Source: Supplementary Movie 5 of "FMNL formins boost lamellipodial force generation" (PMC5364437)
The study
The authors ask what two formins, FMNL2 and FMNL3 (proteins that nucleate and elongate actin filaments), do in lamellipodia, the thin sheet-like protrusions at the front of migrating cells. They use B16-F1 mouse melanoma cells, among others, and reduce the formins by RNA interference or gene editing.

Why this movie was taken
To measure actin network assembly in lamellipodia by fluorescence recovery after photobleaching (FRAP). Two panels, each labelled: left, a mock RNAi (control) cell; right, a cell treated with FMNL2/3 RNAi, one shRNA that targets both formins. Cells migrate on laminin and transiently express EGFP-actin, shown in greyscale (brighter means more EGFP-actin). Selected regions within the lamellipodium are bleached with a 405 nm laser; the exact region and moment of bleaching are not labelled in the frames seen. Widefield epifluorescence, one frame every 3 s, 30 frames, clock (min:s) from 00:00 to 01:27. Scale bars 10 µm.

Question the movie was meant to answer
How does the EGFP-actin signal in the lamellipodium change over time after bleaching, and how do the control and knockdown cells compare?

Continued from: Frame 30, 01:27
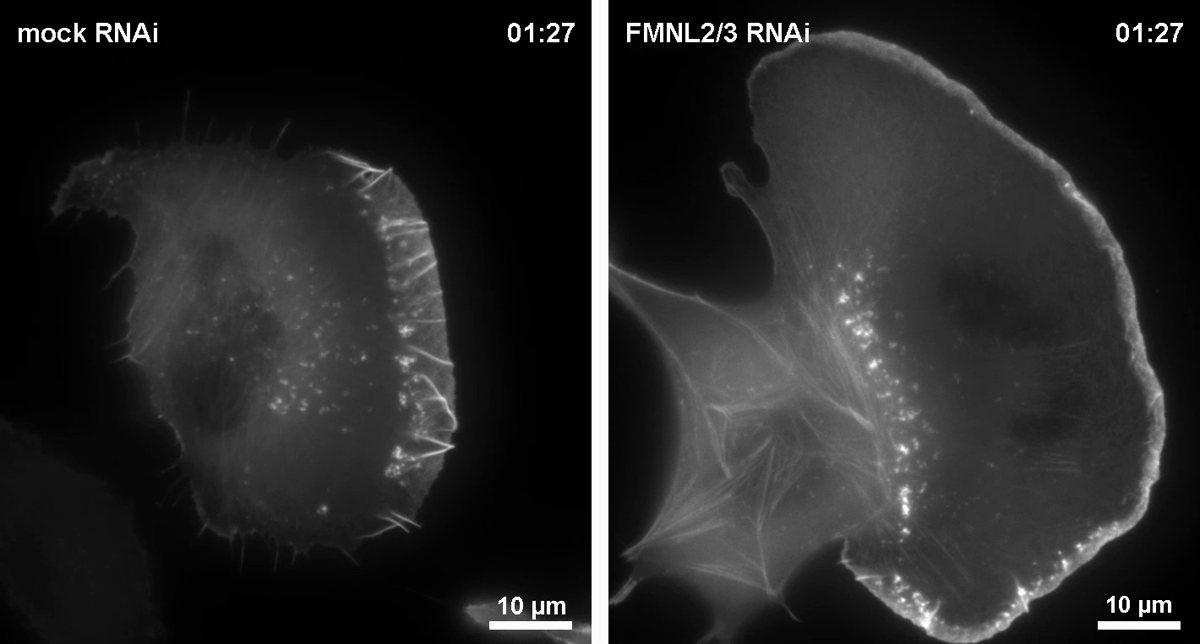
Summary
Lamellipodia grow by adding actin subunits to filament barbed ends at the front membrane, while older network disassembles further back. Before bleaching (00:00–00:09), the control held a band about 5 µm deep, rich in microspikes. The FMNL2/3 RNAi cell held a continuous band only about 2 µm deep, with few bundles. Bleaching appears at 00:12 and darkens filaments along part of each front without visibly disrupting the edge. Both cells then added fluorescent network from the tip inward, forming a rim about 1 µm deep by 00:24. By 00:36 the knockdown band had nearly recovered. The control rim kept deepening, to about 2 µm at 00:36, nearly 3 µm at 00:48 and 4.5–5 µm at 01:12, with near-complete recovery by 01:24. From 00:24 to 00:48 its boundary with the older network slid rearward at about 2.3 µm/min, about as fast as the front advanced. Later the front sped up to about 3 µm/min and rearward drift of the sheet was nearer 1 µm/min, so more of a similar assembly rate became protrusion. The control front advanced about 3 µm over the movie, smoothly. The knockdown front gained about 1 µm in small steps forward and back.

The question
The movie answers this partly. Recovery starts at the front membrane in both cells and spreads rearward (00:12–00:36), so the lamellipodium still assembles actin at its tip when FMNL2/3 are reduced. While both bands were filling (00:18–00:27), the rims deepened equally fast, at about 3.6 µm/min. The control can be followed until about 01:12, at 4–5 µm/min, but the knockdown's shallow band fills by about 00:36, leaving one short interval for an estimate. Its earlier recovery therefore does not show faster assembly. The clear differences are a thinner band, fewer microspikes and weaker, fluctuating protrusion; the knockdown in the study's separate lifeact movie also has a narrow front that often steps back. With one cell per condition, uncorrected EGFP-actin levels and imaging bleaching, a modest rate difference or filament density cannot be judged. Other work reports reduced protrusion and filament density after FMNL2/3 removal [PMC7239657].

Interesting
First, microspike tips in the control slide along the edge in the direction they tilt, and two meet as a V by 01:18. Oblique elongation against the membrane, together with rearward flow, could drive this, and crosslinking could hold the tips together. In fibroblasts, bundle drift slows when flow is reduced, and bundles merge from their tips [PMC7296148]. The movement is clear, the mechanism here a guess. Tracking angle against drift, with and without fascin, would test it.

Second, a bright kink travels about 6–7 µm along the knockdown edge from about 00:30, with the front pulling back behind it. It could be a fold or an oblique bundle in a weakly supported front. The movement is clear, its nature uncertain; membrane and fascin labels would separate these.

Third, bright puncta gather at the rear of the control band from about 00:36. Several stay fixed while the new network moves up to them, and some form where bundles shorten from behind. They could be adhesions, vesicle-associated actin or microspike remnants; co-imaging paxillin, endocytic markers and fascin would help. The knockdown's puncta instead form a persistent row well behind the front. Cells lacking FMNL2/3 accumulate enlarged endosomes [PMC5575334], so altered vesicles are possible, but this may be simply this cell's shape. Confidence is low; count puncta in many cells and attempt rescue with RNAi-resistant FMNL2 or FMNL3.

